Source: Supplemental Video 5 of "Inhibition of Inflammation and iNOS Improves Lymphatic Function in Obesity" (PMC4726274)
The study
The authors compare lean (normal chow) and obese (high fat diet) male C57BL/6 mice, with or without anti-inflammatory treatment or 1400W, an iNOS inhibitor, and measure inflammation around lymphatic vessels and lymphatic transport.

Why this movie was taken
It belongs to a set of four (lean or obese, control or 1400W). From the numbering, this is the lean control, which should have had PBS vehicle intraperitoneally for 10 days; the frames carry no label. Indocyanine green (ICG), a near-infrared dye that binds albumin and is taken up by lymphatic vessels, was injected in the skin of the right distal hind paw; the injection site is at the top right. Imaging of the hindlimb collecting lymphatics in the anaesthetised, warmed mouse began 20 min after injection. Single grey panel, brighter where there is more ICG signal; one image every 8 s for 30 min, condensed to about 30 s. Signal fluctuations were analysed in the final 20 min. No scale given.

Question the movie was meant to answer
Does the ICG signal in the collecting lymphatics change over time, where, and how often?

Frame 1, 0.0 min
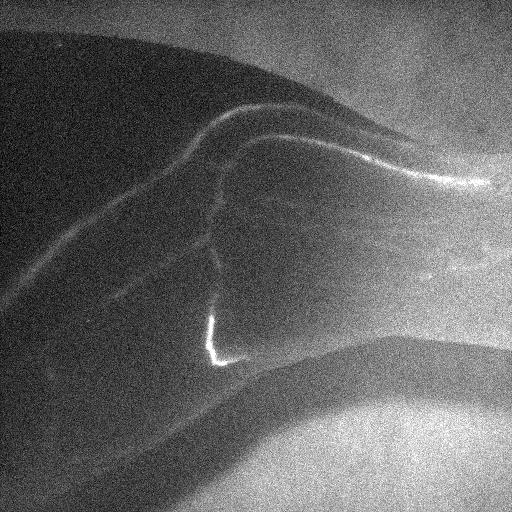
The collecting lymphatics draining the hind paw are already carrying ICG toward the body. Initial lymphatics in the skin take up albumin-bound dye with interstitial fluid and pass it to collectors, which are chains of valved segments (lymphangions). Their muscle contracts rhythmically, and the valves keep each packet moving forward. From other work, nitric oxide made by the endothelium in step with flow helps relax the wall between contractions, whereas iNOS in inflammatory cells around the vessels can swamp that signal and weaken pumping. As the presumed lean, vehicle-treated control, this leg should provide the baseline for the obese and 1400W-treated animals.

At this moment, two main collectors are filled along the leg. One holds moderate dye over a long, continuous course. The other is loaded nearest the paw, fades proximally, and gives off a faint branch before a short, angled, very bright stretch. That stretch is probably one or a few lymphangions holding a packet of dye, though a shallower course under the skin could also make it bright. The diffuse glow toward the paw may be dye in tissue or light scattered from the injection site. Uneven filling suggests packet-like transport, but one frame cannot show contraction, direction or frequency.

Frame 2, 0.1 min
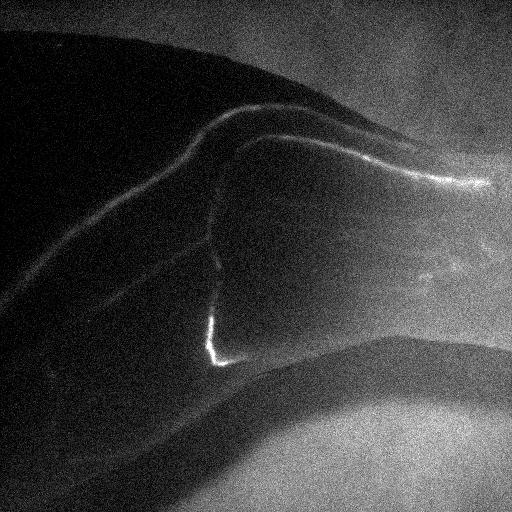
Both collectors stay filled over these 8 s, and dye may have shifted slightly within them, but one interval cannot establish a contraction. The whole image darkened, including outside the leg, so the overall dimming is not dye leaving the limb.

Relative to its surroundings, the long collector now carries dye more evenly: the fainter stretch midway along its proximal course has filled in. Lymph moving on from a neighbouring lymphangion could do this. In the other collector, the stretch just past the bend, before the faint branch, has become harder to see, while the paw-side portion and the short angled stretch stay bright. That could be a segment emptying as its muscle contracts, though weak signal and the darker image could also explain it.

The angled stretch has not moved on, so if it is a packet, it was not ejected in this interval. Its fixed brightness fits a shallower or persistently dye-filled segment equally well.

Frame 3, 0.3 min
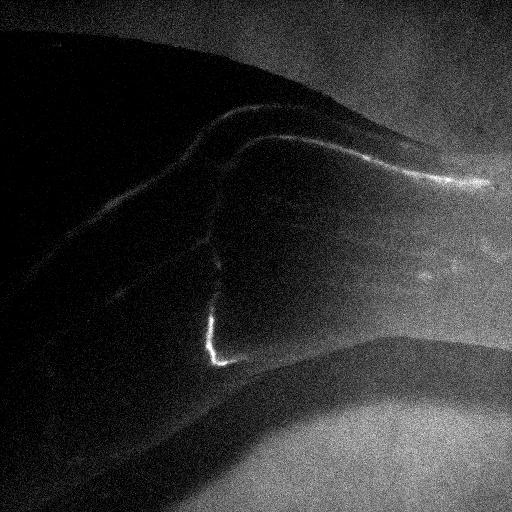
The long collector has probably ejected part of its dye, the first good sign of pumping in this leg. Over 8 s it dims along most of its course. The paw-side stretch nearly disappears, and a modestly brighter segment remains midway along the proximal course, narrowing and fading on either side. The leg is darker again and now sits at the black end of the display, which hides faint vessels and exaggerates losses in them, but the neighbouring collector keeps its paw-side brightness, so the loss is at least partly local. Contraction of several lymphangions would squeeze dye onward, and the remaining segment may be one still filled or just refilling. Reduced inflow from the paw could also contribute, and refilling would be needed to show a cycle.

The second collector shows no matching advance: from its bend to the fork it holds as little dye as before, or less. The two collectors are therefore not simply sharing one pulse from the paw. The bright angled stretch still holds its place, which weakens the idea of a travelling packet.

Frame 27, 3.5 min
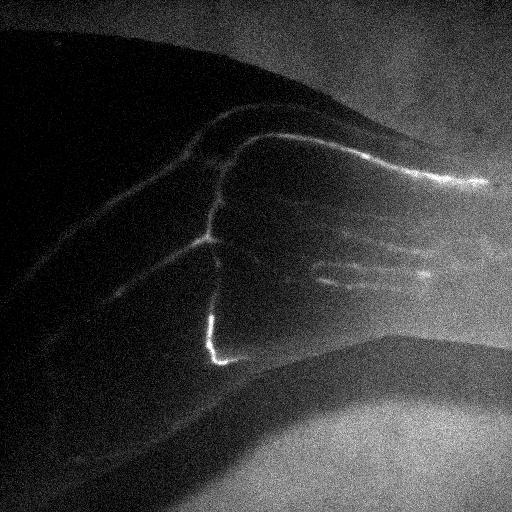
Both collectors are pumping in repeated cycles, the clearest sign so far. The long collector's proximal course empties and refills six times, at about 0.4, 0.7, 1.2, 1.7, 2.5 and 3.2 min, so every 15-50 s. Its crest just upstream does not lose dye at those moments, so lymphangions contracting between closing valves fit better than interrupted supply. Beneath these cycles the crest slowly falls to about half its starting brightness, probably because less dye is entering this vessel from the paw.

The second collector moves dye past its bend in pulses. The stretch between bend and branch fills, loses its dye near the bend at about 1.3 and again at about 2.4 min, then fills more fully. At 2.7 min the crest drops to about half and is full again 8 s later, as a contracting segment would. The branch brightens, fades and brightens again, so the fork probably passes successive boluses proximally. Paw-side signal grows meanwhile, which argues against a failing supply.

In the paw-side skin, thin parallel vessels, two joined in a hairpin, appear more gradually, probably smaller dermal lymphatics filling with dye. The angled stretch never moves, so it is better read as a persistently filled or shallow segment than as a travelling packet.

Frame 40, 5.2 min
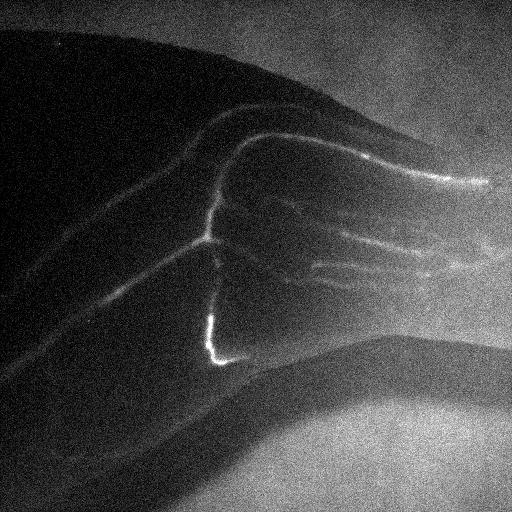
The fork is now sending dye farther up the leg, and a second inflow appears to reach it from the paw-side skin. Dye in the branch, which faded partway along at 3.5 min, advances proximally to the edge of view by about 4.0 min and largely remains there. Successive boluses have probably filled lymphangions beyond the earlier front.

A thin vessel linking the hairpin network to the fork fills at about 3.6 min, just as the bright patch in the hairpin's lower limb fades, then dims and partly returns. That sequence suggests dye passing through toward the fork. I would therefore revise the earlier reading of isolated, gradually filling dermal lymphatics: these are probably pre-collectors or small collectors with pulsed flow.

The long collector keeps cycling, emptying along its proximal course at about 4.1 and 4.7 min and refilling each time, roughly every 30-60 s since the 3.2 min emptying. Its crest also dims slowly to about 4.9 min and recovers by 5.2, so inflow varies beneath the pumping. The second collector's crest drops at 5.1 min and starts to reload. The angled stretch remains fixed.

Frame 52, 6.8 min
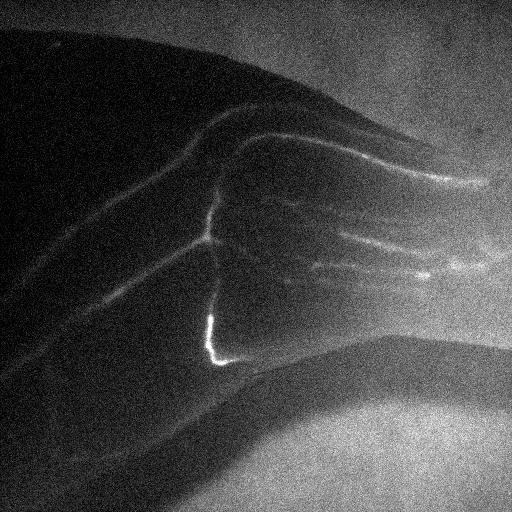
The second collector keeps ejecting and refilling, and its paw-side supply is starting to fail. After reloading strongly at 5.3 min, its crest sends dye through the bend to the fork at about 5.5; the crest and much of the paw-side course then drop abruptly at 6.1 and again at 6.7 min, about 30 s apart, each followed by at least partial refilling. Such sudden, reversible losses fit lymphangions contracting. Beneath them, the paw-side portion fades steadily, so less dye is arriving from the paw. The stretch next to the fork keeps dye, probably held behind valves.

When the bend is full, at 5.5 and more faintly 6.0 min, a short side vessel briefly appears there, pointing toward the long collector. It may be a connection between the two routes that takes dye only when pressure rises, though flow through it is unproven.

Patchy dye also comes and goes in the link from the hairpin network, supporting pulsed inflow there. The long collector's proximal course empties at about 5.3 and 6.1 min, some 50 s apart, and is filled now, repeating its earlier cycle.

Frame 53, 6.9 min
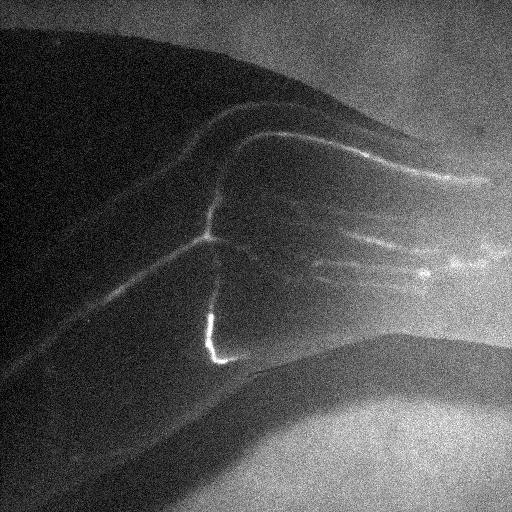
The long collector ejects again while the second is reloading, which is better explained by each vessel pumping on its own than by a change in dye supply shared from the paw. In 8 s, the long collector loses about half its dye along its proximal course but keeps it at the crest. Its proximal lymphangions have probably ejected their contents, about 50 s after the last time, while those at the crest stay filled.

In the second collector, the end of the crest nearest the bend regains dye after the 6.7 min loss, but the stretch between bend and fork is not measurably fuller. The branch beyond the fork looks more continuous toward the edge of view. The whole leg has brightened, lifting faint vessels out of the black, so that apparent smoothness may owe little to lymph movement.

In the paw-side skin, the hairpin's lower limb is clearer for the same reason; any real inflow there is near the noise.

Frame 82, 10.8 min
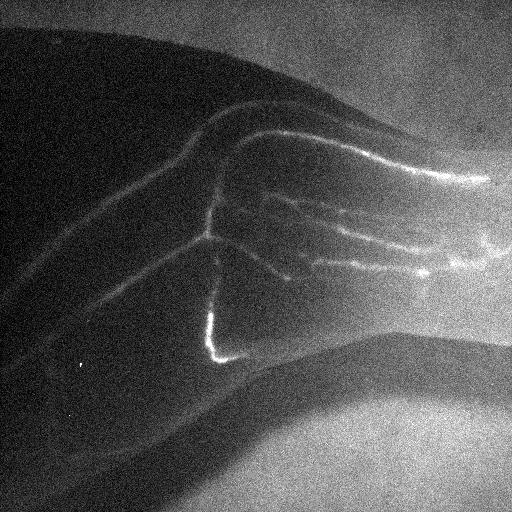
The second collector nearly stops for about two minutes and then restarts abruptly. Its paw-side portion goes on weakening, and at 7.9 min the crest falls to about half and stays low until 9.6, with few clear ejections. The crest empties further at 9.5; then, at 9.7 min, within 8 s, the whole course from paw to fork fills again, and it is still loaded at 10.8. The dermal vessels keep their signal during the lull and the long collector goes on cycling, about once a minute, so neither imaging drift nor a shared fall in supply explains it. An upstream segment regaining its pumping or a valve opening would give so sudden a return; renewed uptake at the paw alone should be more gradual.

The branch beyond the fork thins and breaks up during the lull. By 10.8 min it has refilled near the fork but remains faint toward the edge of view, as if the new bolus has not yet fully passed.

The link from the hairpin is patchy, then continuous at 10.1 and brighter at 10.8, just as the hairpin's lower-limb patch disappears. This repeats the earlier sequence and supports pulsed drainage into the fork. A short cross-connection also shows between dermal vessels from 8.3 min, and a very faint upper dermal channel begins to show toward the second collector.

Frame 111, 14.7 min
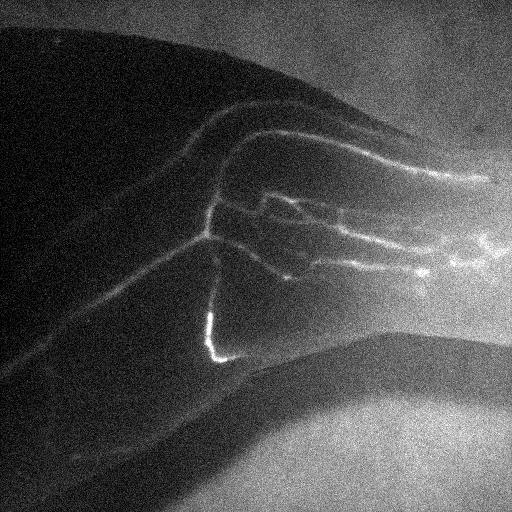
The dermal network now drains into the second collector by another route, so this collector gathers lymph from several inlets. A thin vessel from the upper dermal lymphatics, only just detectable earlier, strengthens from about 11.5 min and by 12.1 joins the collector between bend and fork; the cross-connection and looped vessels behind it brighten too. Dye-laden lymph has probably been reaching this existing channel in growing amounts.

One ejection can be followed along the collector: the crest empties at 11.9 min, refills 8 s later, and by 12.1 the stretch beside the fork and the branch to the edge of view are bright. The crest empties again at 13.1 and 14.5 min, about every 70-90 s. The paw-side portion is moderately dimmer than at 11.5, so supply has eased, and it has just recovered from an ejection.

The hairpin's lower limb reloads by 13.3-13.6 and then loses its patch while the link brightens up to 14.5, again as pulsed drainage would. The long collector surges at 13.3 and 14.5 min, with or just after the second collector's ejections and with no rise at its own crest, then empties at 14.7. The side connection is visible at 12.9-13.3 and faintly at 14.5, so some lymph may be crossing to it.

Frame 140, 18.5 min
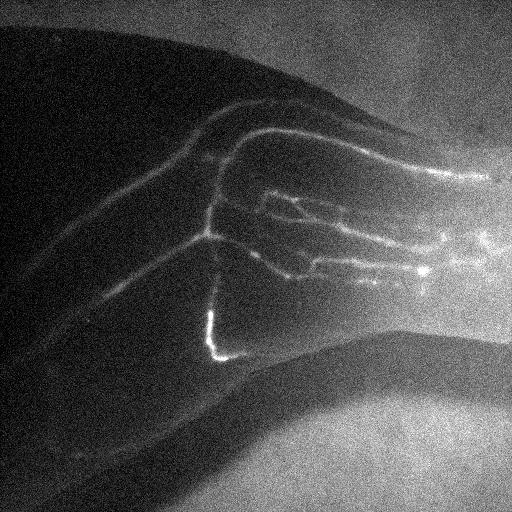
The second collector's ejections now coincide with surges in the long collector, so the two routes are coupled at least at these moments. The second collector's crest empties at 15.2, 16.7 and 18.3 min, about 90 s apart, and the long collector brightens at 15.5, 16.7 and 18.3. Each surge begins where the short connection from the bend meets it, with no rise at its own crest, and the connection is visible at about the same times. Lymph crossing over would do this, although a contraction shared by both vessels remains possible. The long collector also keeps its own faster cycle, emptying roughly every 40 s.

The branch beyond the fork clears in cycles of about 25-55 s rather than staying filled. Dye gathers repeatedly at the same place partway along, and more faintly at a second place nearer the edge of view, while the vessel between thins. Such fixed stations suggest lymphangions filling behind valves more than one packet moving.

The paw-side part of the hairpin's lower limb, faint since about 8 min, refills patchily from 15.3 and again feeds the link, where small boluses suggest it keeps delivering pulses.

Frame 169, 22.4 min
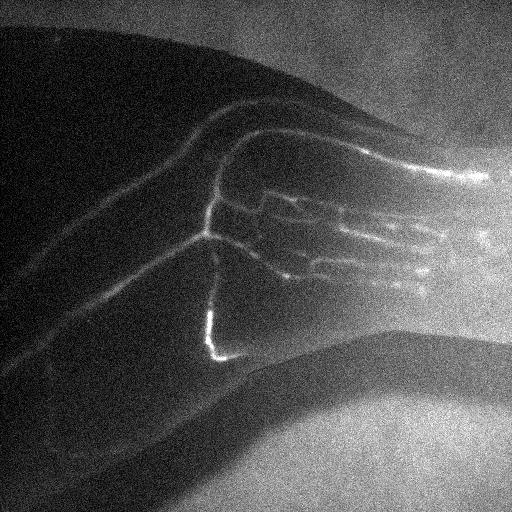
The dermal network keeps feeding the fork in packets, and its drainage is shifting among parallel channels. In the hairpin's lower limb, an elongated bolus builds beside the link at 19.7-19.9 min; 8 s later the limb has emptied, and within 16 s a bright spot lies in the link near the fork. Another bolus and spot appear at about 22.3. This order fits lymphangions passing boluses toward the collector. The hairpin's upper limb dims, while another upper dermal vessel fills in beads from about 19.9. Local valve opening or changing inflow could cause this redistribution.

The branch beyond the fork goes on cycling, with a marked emptying of its proximal part at 21.1; it is full again now.

The long collector also keeps its rhythm, emptying at 19.2, 19.9, 20.5, 21.1 and 21.5 min, about every 25-40 s, and filling between; it is filled now. The second collector's crest empties at 19.7, 20.8 and again at this moment, while the stretch beside the fork is bright, so it has probably just ejected past the bend. Its paw-side portion had been slowly building up over the past minute and a half.

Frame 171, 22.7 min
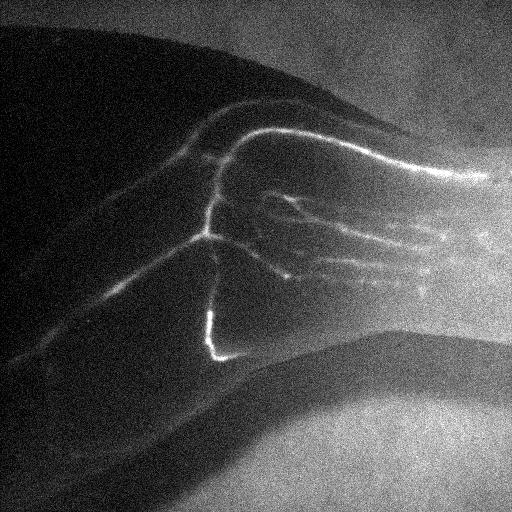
The second collector drives a large bolus from the paw to its bend in about 16 s, releasing the dye that had been building up. Filling begins near the crest at 22.5 min, then the whole paw-side course brightens within the next 8 s. Such speed after a slow build-up fits coordinated contraction of upstream lymphangions, though a sudden inflow is possible.

As the bolus reaches the bend, the side connection reappears, supporting the idea that it takes dye when pressure rises. The long collector dims proximally yet keeps a bright spot opposite the connection. Some dye may be crossing there, but the dimming also fits the collector's own ejection.

Beyond the fork, the continuous column breaks into a compact packet with thinner dye ahead, as expected from segmental contraction.

The upper dermal inlet and short cross-connection fade while their feeding vessel becomes continuous into the loop. These channels are probably emptying and refilling in turn; the rising collector pressure might also hold back inflow at the inlet.

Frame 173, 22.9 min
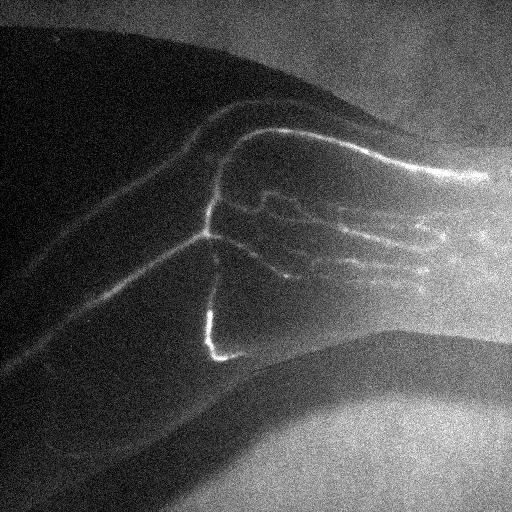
The second collector passes its bolus through the bend and into the branch within 16 s. The bend loses dye while the stretch beside the fork stays bright, and beyond the fork the packet gives way to a continuous column reaching the edge of view. The paw-side portion remains well loaded, so local ejection fits better than failing supply.

As the bend empties, the upper dermal loop drains toward it: the loop's bright patch shrinks and then disappears while the inlet fills into a continuous thread joining the collector. This order supports forward flow through the inlet and fits my guess that high collector pressure held it back, although the loop's own contraction could suffice.

The side connection also fades, while the long collector's bright spot disperses and its proximal course refills. That is what crossover would produce, but the long collector passing on its own bolus would look the same.

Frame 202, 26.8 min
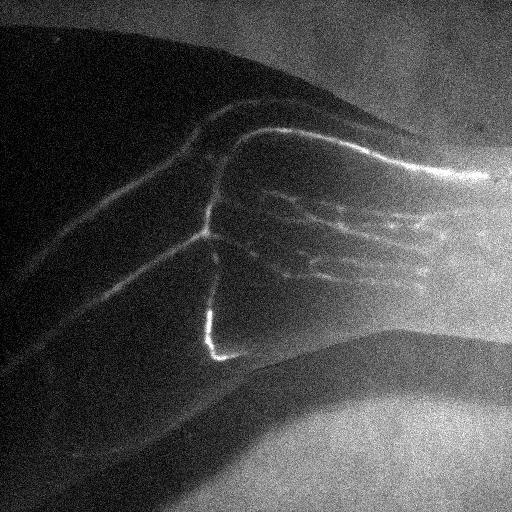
The second collector ejects twice more, and each time the long collector fills within seconds, the best case so far for lymph crossing between them. At 23.9 min its crest and paw-side course thin to about half while the stretch beside the fork stays full. Eight seconds later the crest, bend and side connection are bright, and after another 8 s the long collector surges from the junction onward to the far end of its proximal course. At 25.9 the crest thins again, and at 26.0 the connection and long collector fill together. The long collector's own crest barely changes, so inflow from its paw-side segments does not explain these surges, although a contraction travelling into both vessels could contribute. Between them it keeps emptying and refilling, as it does at 25.1 and 26.3 min.

Outside these brief ejections the paw-side portion is well loaded, so the filling at 22.7 min is better read as the start of sustained higher delivery than as one passing bolus.

The dermal network keeps delivering pulses. In the hairpin's lower limb, dye beside the link is lost by 23.7, returns by 24.0, and later builds again at 25.6-26.1, with the short cross-connection filling and fading alongside it. The upper inlet empties and refills repeatedly. At this moment the link, branch and inlet all hold less dye.

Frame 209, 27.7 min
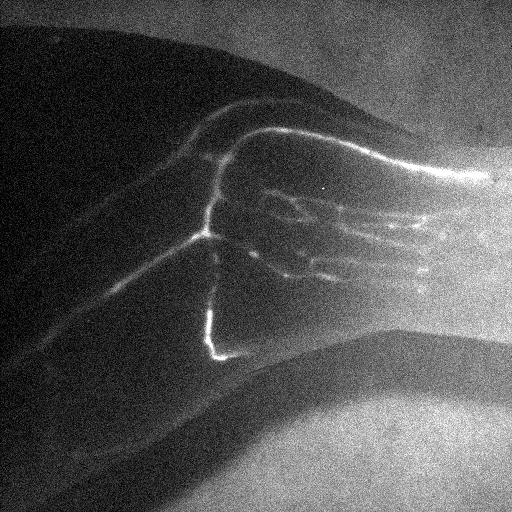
The two collectors now repeat the coupled cycle seen at 22.7 min, twice, about 40 s apart. At 27.1 and again at 27.7 min, the second collector's bend fills, the side connection takes dye and the long collector empties proximally; between these moments the connection and bend fade while the long collector partly recovers. The recurring order makes a working connection more likely. Its direction is open, though: a bolus in the bend could spill across, or the contracting long collector could push dye back toward the bend.

At the same two moments, the link carries a compact bolus near the fork and the branch holds a packet with thinner dye ahead, so several segments are probably contracting close together. The paw-side portion stays loaded.

The upper inlet and loop brighten at 27.1 while the bend is full, but the inlet fades by 27.7 as the bend refills. I would therefore weaken the idea that collector pressure alone holds this inflow back; the loop's own contraction probably matters too.

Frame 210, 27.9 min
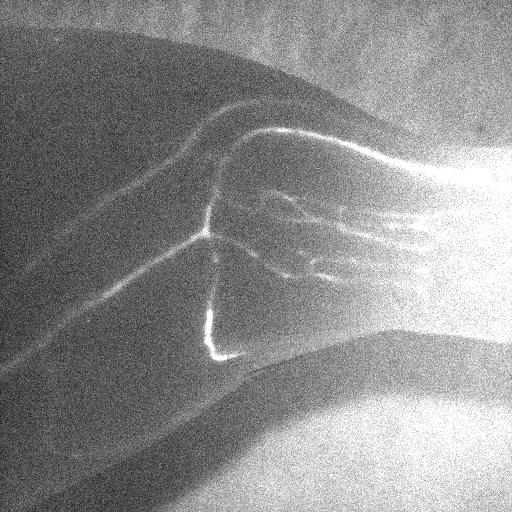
The second collector releases the load that had filled its bend at 27.7 min, as it did at 22.9. Within 8 s its bend loses most of its dye, the stretch beside the fork also thins, and beyond the fork the compact packet gives way to a column extending toward the edge of view. The bend's lymphangions have probably contracted and pushed their load on. The crest above the bend stays well filled, which argues against a failing supply. The whole image brightened, including outside the leg, and the paw side is now too bright to read, so only relative shifts elsewhere count.

The side connection fades as the long collector refills along its proximal course. That repeats the coupled cycle and fits dye crossing toward the long collector, but its own pumping could add to it.

The link's compact bolus near the fork has become a thinner, more continuous thread, probably as it discharges into the emptying fork. In the upper dermal network, the feeding vessel now runs continuously into the loop, consistent with reloading.

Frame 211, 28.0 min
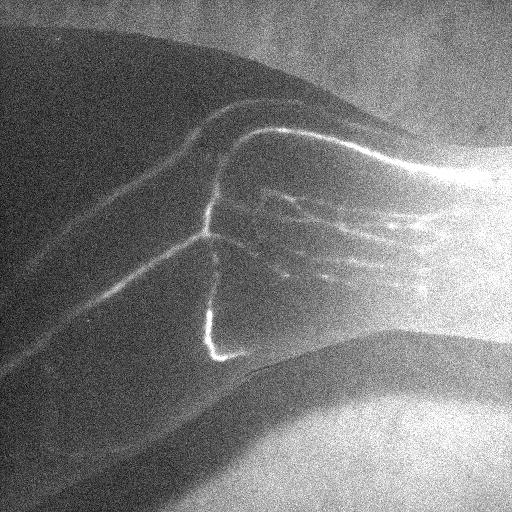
The dermal network passes on another small pulse as the second collector reloads after its ejection. In the hairpin's lower limb, the elongated bolus beside the link shrinks to a spot, the short cross-connection fades, and the link breaks into patches, while a patch shows in the upper limb. One channel emptying as its neighbour fills would fit separate segments contracting in turn, but the image is darker than 8 s ago, and the change of brightness alone could make these faint vessels come and go.

In the second collector, dye brightens again from partway below the bend to the fork. The paw side is still too bright on this display to judge. The branch still holds dye to the edge of view, with a brighter stretch partway along.

The long collector stays filled along its proximal course. Its faint paw-side streak, masked by the bright image 8 s earlier, can be made out again. This shows that its own upstream segments still carry dye, but not that more is arriving from them.

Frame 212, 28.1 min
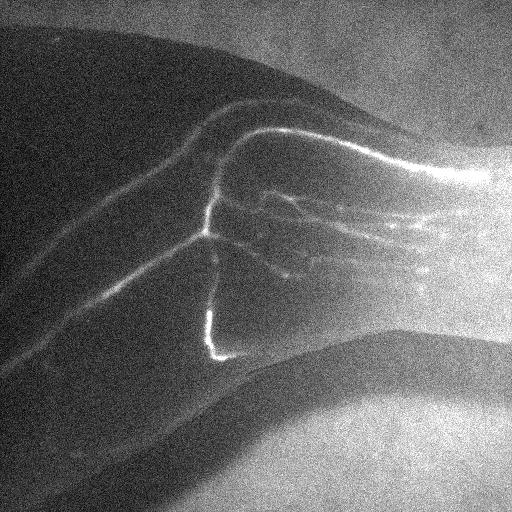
The dermal network discharges toward the second collector. Over 8 s, the spot in the hairpin's lower limb disappears and the patch in its upper limb fades. The link changes from patches to a nearly continuous thread reaching the fork, with a small bolus still at its inlet, and the short cross-connection reappears. The same order as before, loss upstream and filling downstream, fits small segments ejecting into the link, although the slightly darker image exaggerates the losses.

The upper inlet shows as a thin thread to the collector, little changed, while the collector goes on reloading from bend to fork. An inlet that stays open as the collector fills weakens the idea that collector pressure alone holds this inflow back.

The long collector gains dye toward the edge of view with the side connection barely detectable, so it is probably passing its own load proximally.

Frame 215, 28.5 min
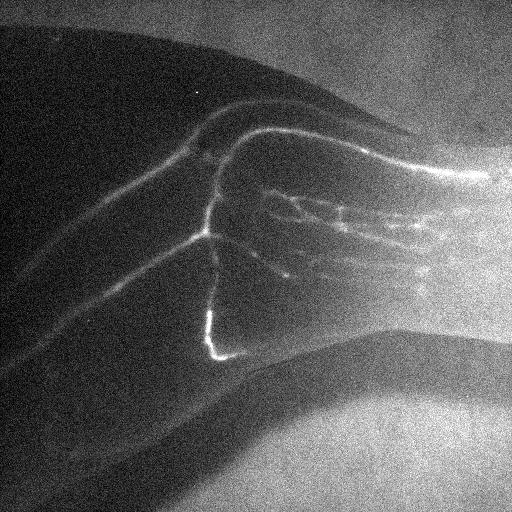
The second collector ejects again, about 45 s after its bend last filled, and dye probably crosses into the long collector. By 28.4 min its paw-side course and crest have narrowed to a thinner line with a small bright bead, perhaps dye held at a valve, while the bend and fork fill. Contraction of the upstream lymphangions would do this.

The side connection starts to show beside the full bend, and by 28.5 min dye reaches the long collector. That vessel brightens from the junction onward, to almost twice its level 8 s before, while its crest stays the same and the second collector dims from bend to fork. This repeats the order seen at 23.9 and 25.9 min and favours flow toward the long collector. A contraction passing into both vessels could add to it, since a valve in the long collector may lie close to the junction.

The link breaks into separate boluses, and the upper inlet fades as the loop loses its bright patch and the cross-connection fills, again as if neighbouring dermal segments pump in turn.

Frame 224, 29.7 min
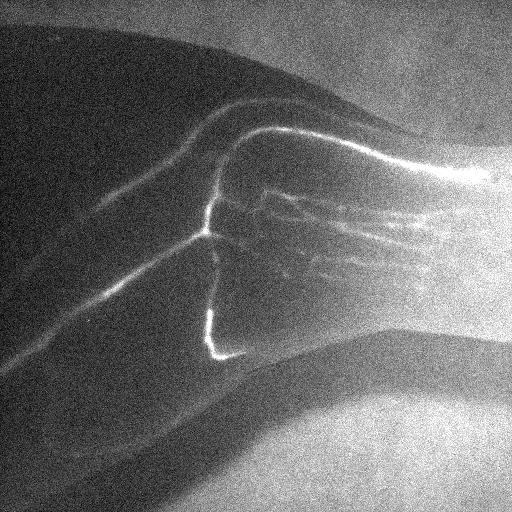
The second collector delivers its largest bolus of the recording, then both collectors go on cycling. At 28.7 min, 16 s after its crest began reloading, dye floods crest, bend and fork, and the branch fills brightly to the edge of view. By 28.9 the bend is still full and the side connection is at its clearest, the fork and branch have emptied, and the long collector surges from the junction onward without any rise at its crest. Lymph backing up behind the fork as the branch clears would spill across in this way.

The long collector was low at 28.7, carries that surge toward the edge of view by 29.1, nearly empties at 29.3 and is full again now. The connection is no longer visible at this second refill, so the vessel also fills and empties by its own contractions. The paw side of the second collector is too bright on the display to judge its load.

In the branch, dye beyond midway drains and returns repeatedly, while the bright stretch keeps reappearing at the same place, probably a lymphangion filling behind a valve. The long collector's dye now also stops abruptly partway along, perhaps at another valve.

The link becomes a continuous thread at 29.1 and is faint now, while the upper inlet reappears, so the dermal inlets are still taking turns.

